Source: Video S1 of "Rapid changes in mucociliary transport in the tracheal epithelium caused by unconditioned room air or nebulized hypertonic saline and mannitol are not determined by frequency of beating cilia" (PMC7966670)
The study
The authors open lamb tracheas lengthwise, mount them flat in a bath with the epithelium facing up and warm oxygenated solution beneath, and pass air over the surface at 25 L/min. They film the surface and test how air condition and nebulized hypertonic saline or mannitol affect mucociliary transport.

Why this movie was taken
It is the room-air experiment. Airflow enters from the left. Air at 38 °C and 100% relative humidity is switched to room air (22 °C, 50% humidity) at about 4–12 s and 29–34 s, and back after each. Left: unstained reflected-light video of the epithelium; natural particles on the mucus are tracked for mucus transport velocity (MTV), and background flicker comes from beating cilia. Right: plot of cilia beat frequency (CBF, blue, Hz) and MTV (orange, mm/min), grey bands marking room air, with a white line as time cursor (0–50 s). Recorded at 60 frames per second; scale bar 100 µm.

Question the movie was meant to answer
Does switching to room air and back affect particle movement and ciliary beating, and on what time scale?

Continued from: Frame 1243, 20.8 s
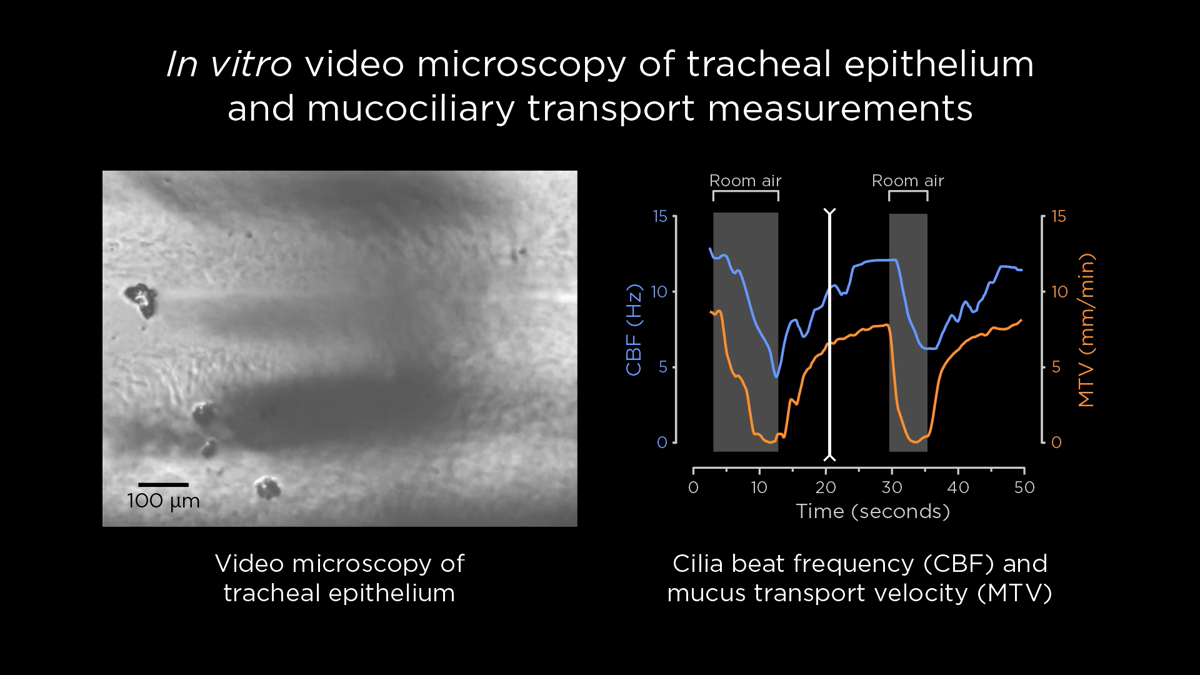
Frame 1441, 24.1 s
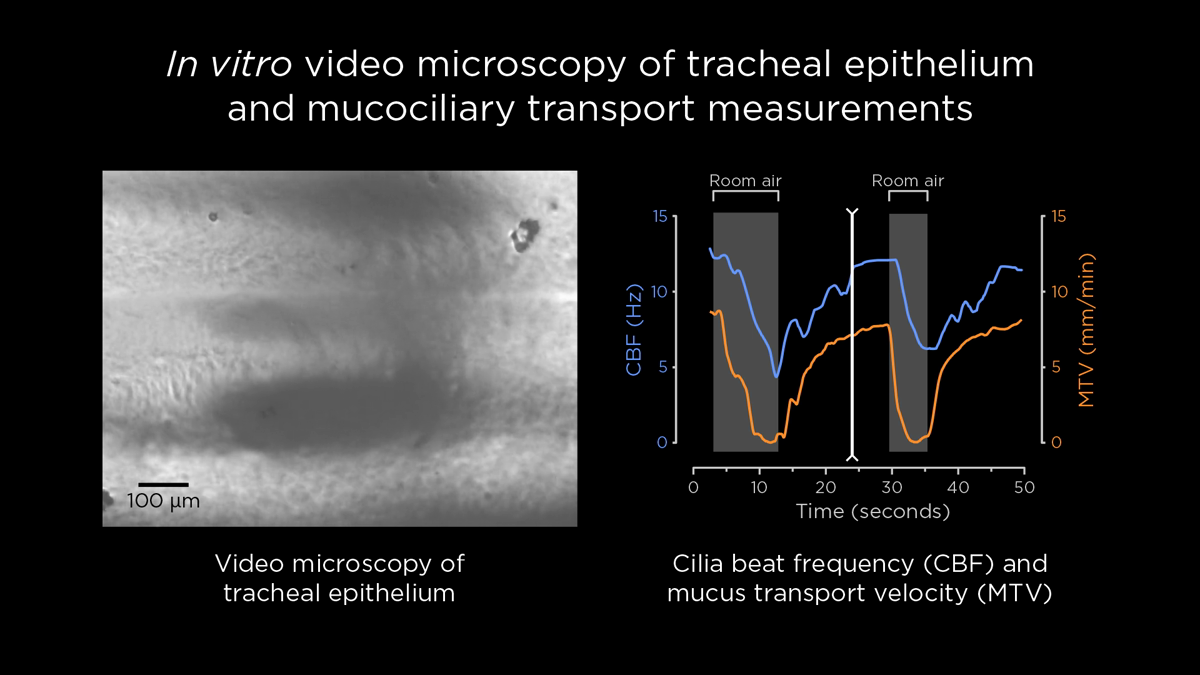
The cilia have recovered near-normal coupling with the mucus about 11 s after warm, humid air returned. The older clumps are carried out toward the air inlet at roughly 98 µm/s (5.9 mm/min). A new ring-shaped clump then enters from downwind and moves at about 104 µm/s (6.2 mm/min), so the sheet is still speeding up gradually but stays below the plotted 7.1.

CBF dips from about 10.4 to 9.8 Hz near 22-23 s before climbing past 11, while MTV rises smoothly throughout. The elastic sheet probably averages many cells, so a brief local dip need not slow it, though flicker-based CBF is also noisy. Advance per beat is 9-10 µm against about 10 at baseline. The mucus and periciliary layer therefore seem largely restored, leaving much of the remaining shortfall in speed to beat frequency, probably as the tissue finishes rewarming.

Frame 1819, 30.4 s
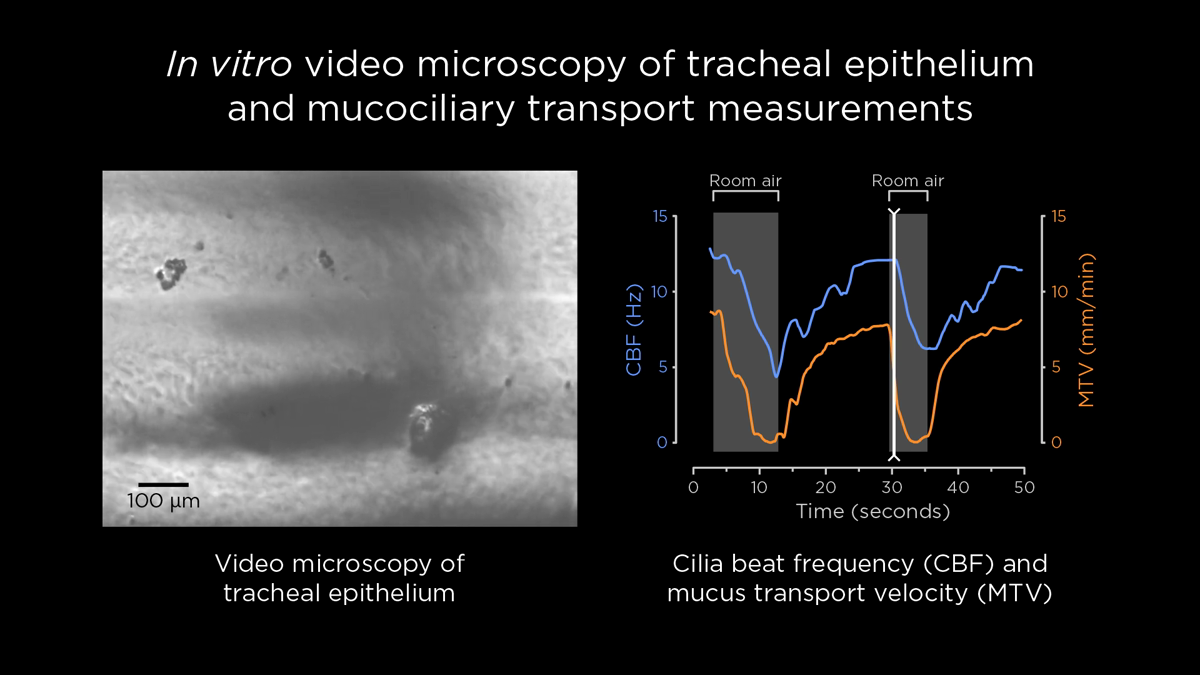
The ciliated epithelium has largely recovered from its first room-air exposure, and the second has just reached it, barely slowing the mucus so far. The ring-shaped clump travels about 710 µm upstream in 6.3 s, its pace rising from roughly 104 to 118 µm/s (6.2 to 7.1 mm/min). A smaller clump and a newly arrived one about 100 µm across keep pace with nearly unchanged spacing, so cilia still drive a coherent sheet whatever load it carries.

CBF settles at 12 Hz and the particles reach some 90% of their starting pace, giving about 10 µm per beat. The first exposure therefore left little lasting deficit in dynein activity or cilia-mucus coupling.

In the last 0.3 s the clumps ease from about 118 to near 109 µm/s, just as the surface reflectance rises as it did at the first exposure. Plotted MTV has already fallen to around 5, again ahead of the particles, while CBF holds at 12. Mucus slowing before beat rate repeats the first exposure, favouring early loss of coupling, probably from surface drying, though the slowing is still slight.

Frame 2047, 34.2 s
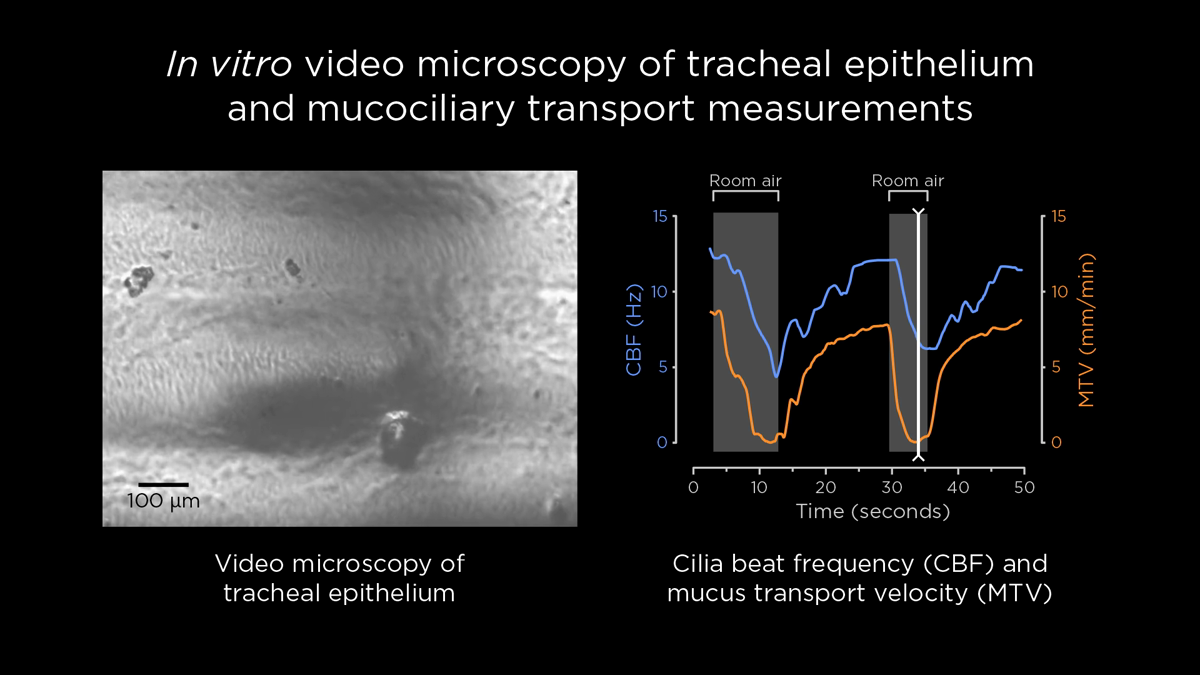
Room air has stopped the mucus again, faster than before, while the cilia are still beating. All three clumps decelerate smoothly from about 6.5 mm/min at 30.4 s to below 0.6 at 31.6 s, then stay still. They and the tissue shift sideways together by a few micrometres as the air changes, but the clumps are not blown back.

When the sheet halts, plotted CBF is still about 10 Hz, a rate that accompanied roughly 6 mm/min during recovery. Slow beating therefore cannot explain the stall; lost cilia-mucus coupling or shortened strokes must contribute. CBF then falls toward 6-7 Hz, probably from cooling, and flicker continues in many patches. Ripples sharpen as the mucus stops, at the same places in the tissue as in the first stall although the mucus there has since been replaced. They also stay frozen, so they are probably epithelial relief seen through thinned liquid, rather than travelling metachronal waves.

The halt comes about 2 s after the plotted switch and little over 1 s after the surface visibly responds, against about 6 s and 4 s before. Incompletely replenished surface liquid could leave less reserve against drying, but CBF also falls sooner, so faster air exchange is equally possible.

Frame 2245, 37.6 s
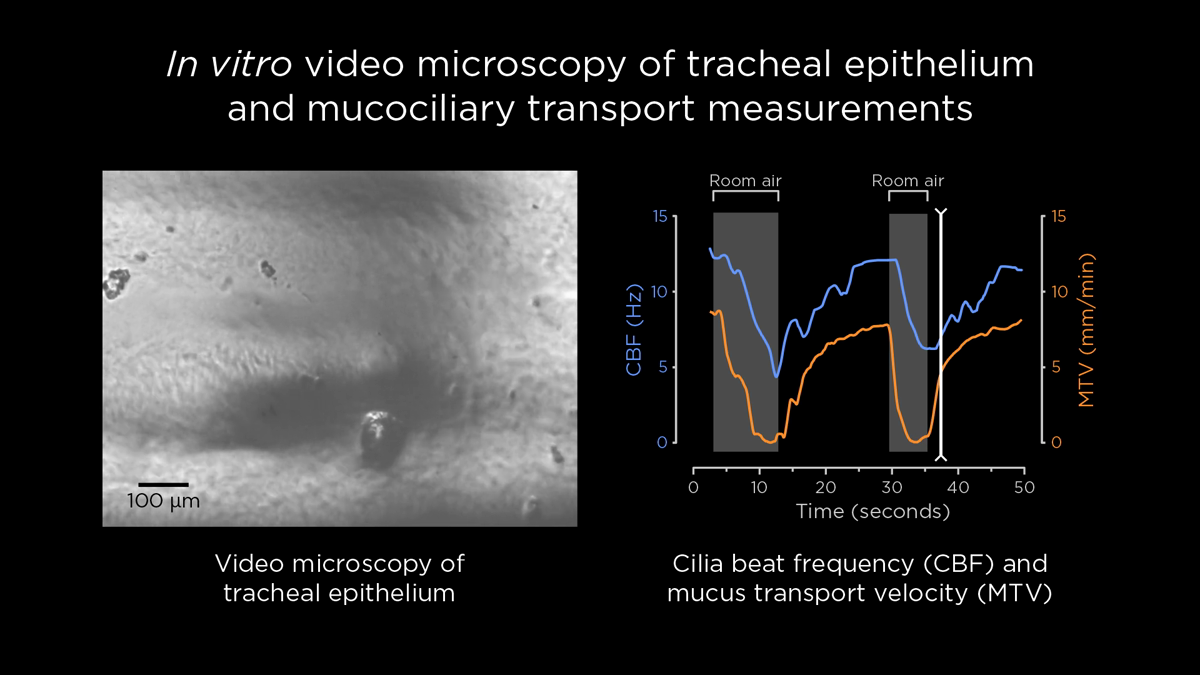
The cilia regain their grip on the mucus soon after warm, humid air returns, before their beat rate has clearly recovered. The three clumps creep only a few micrometres until the two upper ones start at about 36.5 s and the large lower one some 0.3 s later. They end 40-48 µm upstream, most of it in the last 0.6 s at up to about 65 µm/s (3.9 mm/min). The plot, again leading the particles, reads near 4.7.

CBF stays at about 6.2 Hz during the stall and the start of motion, climbing to only about 7 Hz at the cursor. The same frequency thus accompanies both no transport and motion, soon about 9 µm per beat. Rewarmed dynein cycling faster cannot explain the restart; restored coupling, or larger strokes, must. In the first recovery CBF turned up first, so that order is not fixed.

The surface responds to humid air at about 35.2 s, so restart takes 1.3-1.6 s against 2.6-2.9 s before, probably because the shorter exposure removed less water. The ripples lose contrast as soon as the air changes, well before motion returns. Condensation rebuilding the surface liquid could do this, though the changed air could also alter the optics.

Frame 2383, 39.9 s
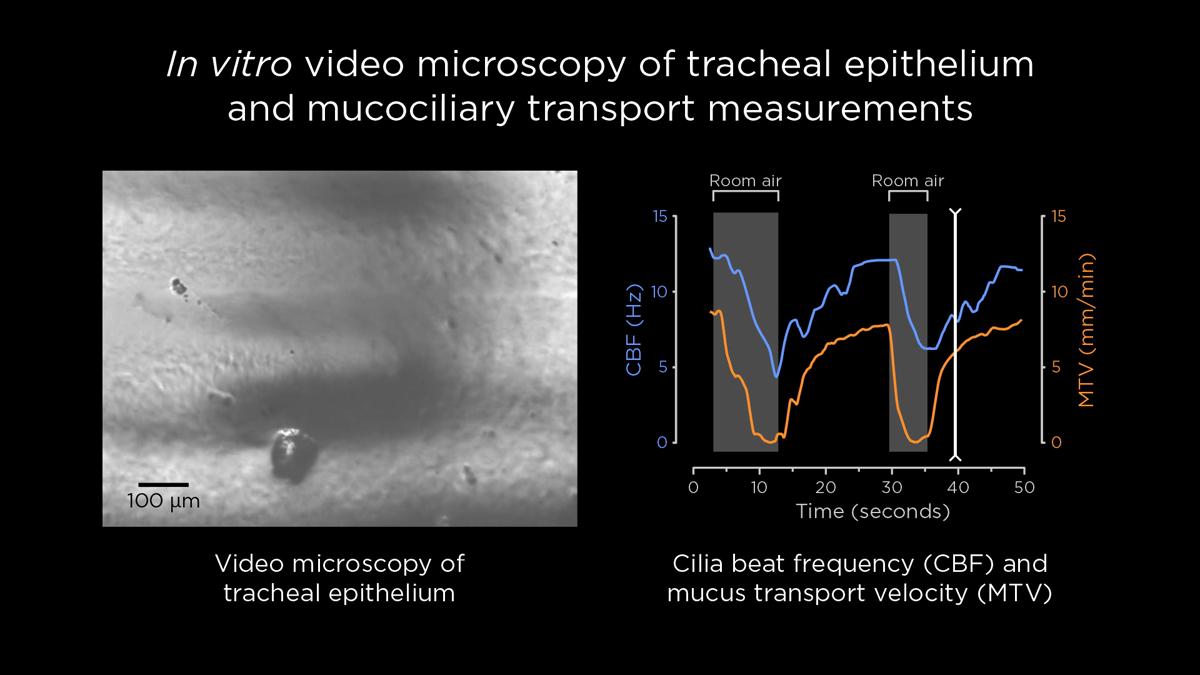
The cilia now grip the mucus almost normally again, so the remaining transport deficit is increasingly one of beat rate. The upper clump and the much larger lower one both travel about 185 µm upstream in 2.3 s with their spacing preserved. The sheet thus moves as one body after its second stall, as it did after the first. Pace keeps rising, from roughly 68 to just over 90 µm/s (4.1 to 5.5 mm/min), less steeply than at the restart; the plot still leads, at about 6.

CBF climbs from 7 to about 8.4 Hz, then dips to 8 without interrupting the mucus. The particles advance some 9-11 µm per beat, near baseline. About 4.6 s after humid air returned, this is faster than at the same stage of the first recovery (about 70-75 µm/s) at similar CBF. The shorter exposure probably left less water to replace, so coupling returned sooner, while dynein still awaits rewarming.

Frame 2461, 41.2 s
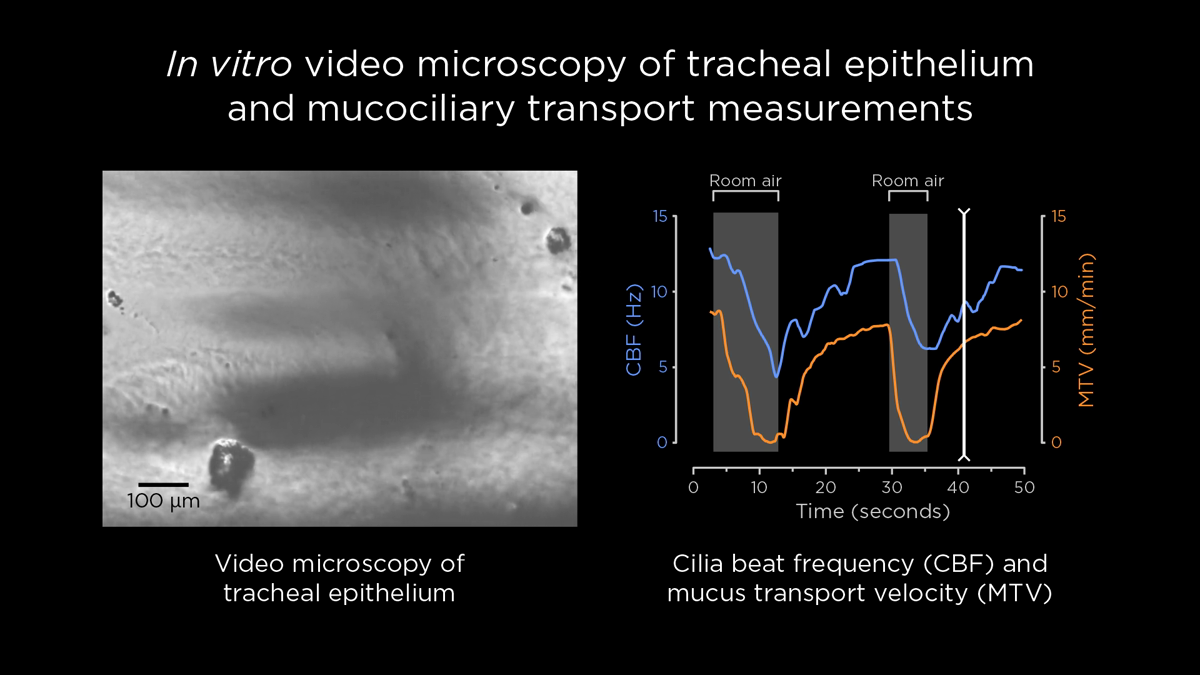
The cilia have regained essentially full coupling with the mucus about 6 s after humid air returned, so beat rate is now the main limit on clearance. The upper clump and the large lower one travel upstream at a fairly even 95-97 µm/s (5.7-5.8 mm/min), slightly faster than at the end of the previous interval, with the plot still slightly ahead at 6.6.

CBF climbs from about 8 to just over 9 Hz, giving roughly 11 µm per beat, as at baseline. During the first recovery the sheet reached this speed only about 8 s after the switch, at nearer 10 Hz. This again suggests less water to replace after the shorter exposure, while dynein probably still awaits rewarming.

New clumps arrive from downwind on the moving sheet. Ripples remain at the same places in the tissue while particles slide past, as expected for fixed epithelial relief rather than for travelling metachronal waves or wrinkles carried by the mucus.

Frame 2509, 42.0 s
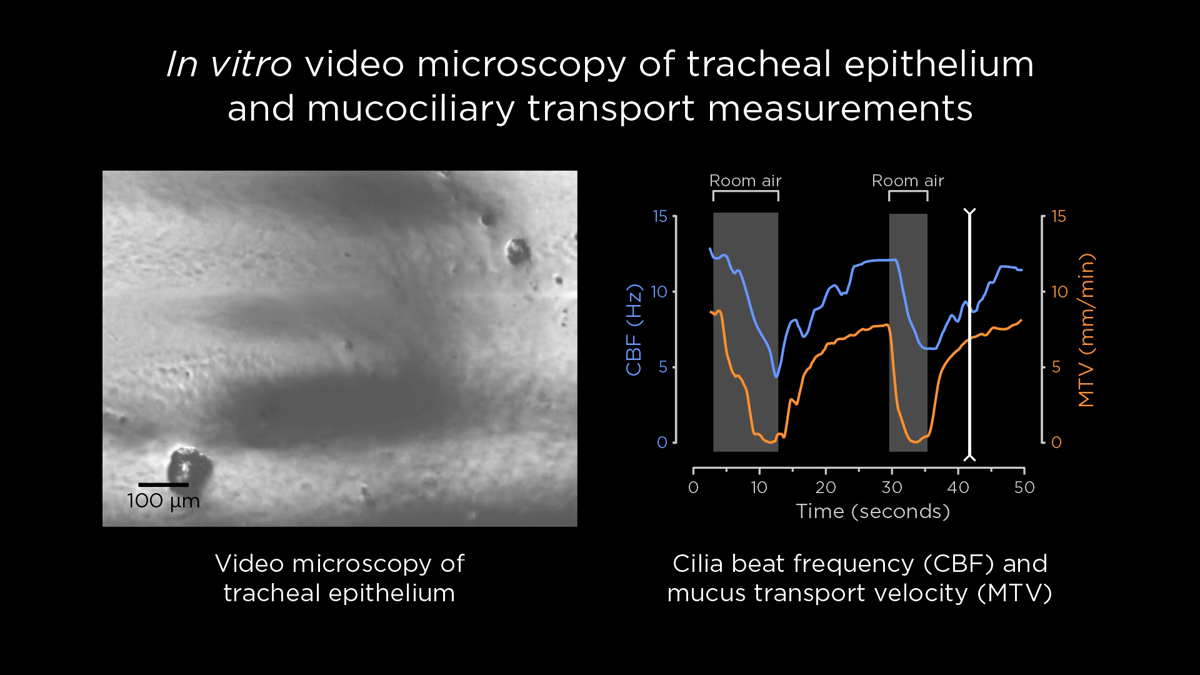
The cilia keep the mucus moving at full coupling even though their plotted frequency dips briefly. The large lower clump, the upper clump and its small satellite each travel 80-85 µm upstream in about 0.8 s, in roughly even steps. That is 100-105 µm/s (6-6.3 mm/min), at most slightly faster than before, and the plot still leads at about 6.9. A small fixed spot in the shaded tissue does not move, so the mucus is sliding over stationary epithelium.

CBF eases from just over 9 Hz to slightly below, yet the sheet does not slow, and advance per beat stays near 11-12 µm. As with the dips in both recoveries, CBF is probably a local flicker measure, while the elastic mucus averages the work of many cells; measurement noise is equally possible. Surface hydration thus seems adequate for transport, and the remaining shortfall still tracks beat frequency, probably limited by rewarming. Ripples persist in the same region as particles pass.

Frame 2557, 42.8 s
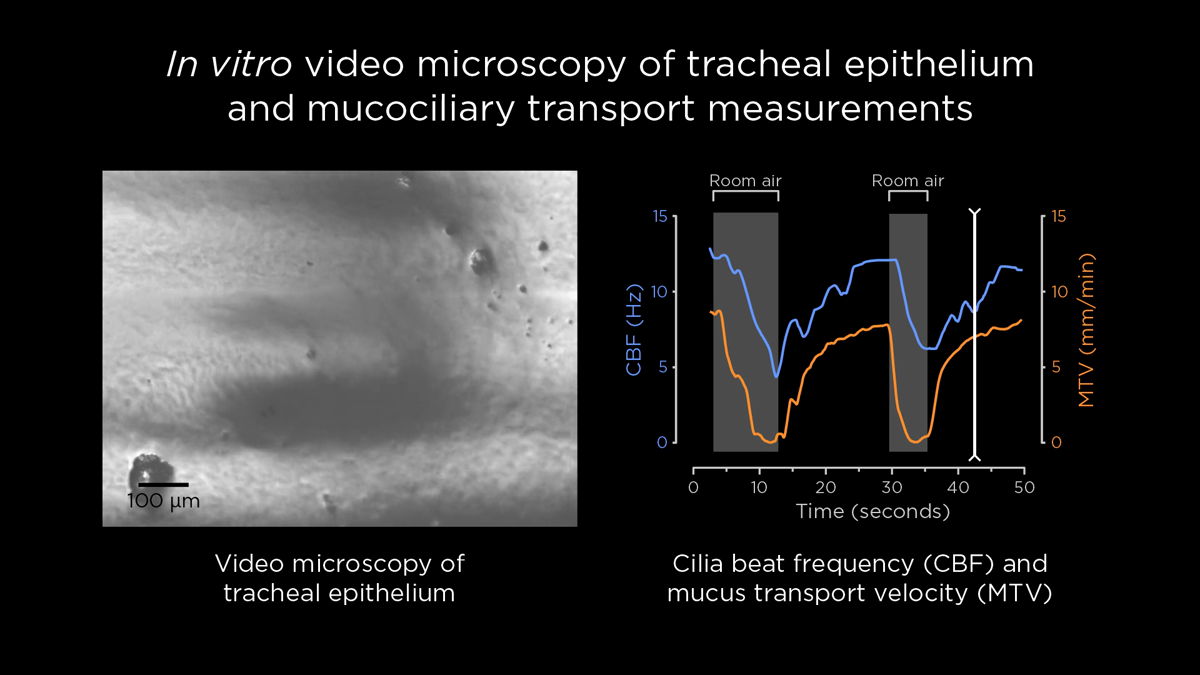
The cilia hold the mucus at a fairly steady speed with full coupling, and recovery briefly pauses before beat rate rises again. The large lower clump, the upper clump and the small particle between them travel 76-84 µm upstream, about 95-105 µm/s (5.7-6.3 mm/min), while a fixed spot in the tissue stays put. CBF bottoms near 8.7 Hz and is just turning up, so each beat still advances the mucus about 11 µm.

All three also drift sideways, the upper two along a path tilted some 16° from the airflow axis and the lower clump by about 8°, so the sheet is being slightly sheared. At baseline the tilt was only about 3°, and 6-7° late in the first recovery. Oblique mounting would not change during the film, so the sheet's heading has probably turned, perhaps because the balance of pull between ciliary fields, or the load each carries, shifted during recovery.

Plotted MTV is nearly flat around 7, yet the particles remain about 1 mm/min below it. A time lead alone cannot explain this gap; a small scale or averaging difference probably contributes.

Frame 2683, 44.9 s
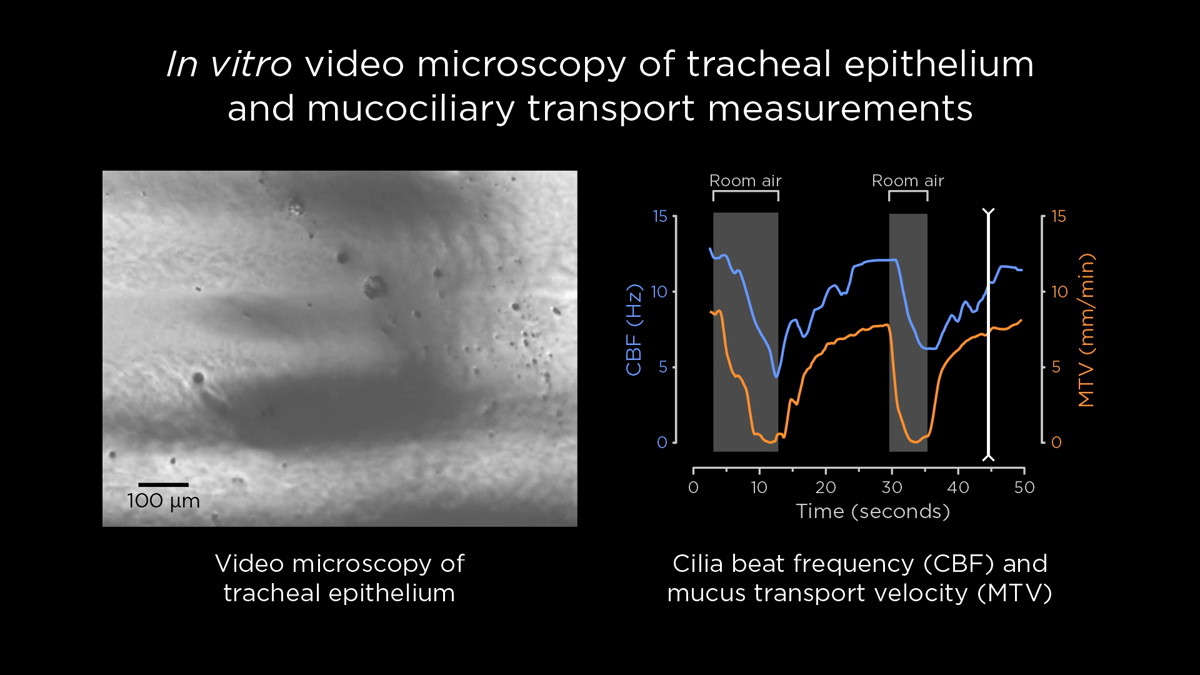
The cilia beat faster again, and the mucus speeds up with them. CBF climbs from about 8.7 to 10.5 Hz, probably as dynein continues to rewarm. The upper clump and the particles on its upstream side travel about 220 µm, rising from roughly 96 to 110 µm/s (5.8 to 6.6 mm/min). Advance per beat stays near 10-11 µm, so coupling remains essentially normal and beat rate sets the pace. The sheet gains slightly less than the plotted frequency does, which fits local or noisy CBF measured against mucus that averages many cells.

The upper particles keep an oblique heading, about 12-14°, and fixed tissue spots stay put, so the mucus still slides obliquely over stationary epithelium. Fine oblique folds now trail one particle and travel with it, probably a local deformation of the mucus surface. They differ from the ripples that stay at fixed places in the tissue, which are more likely epithelial relief. More small particles arrive from downwind.

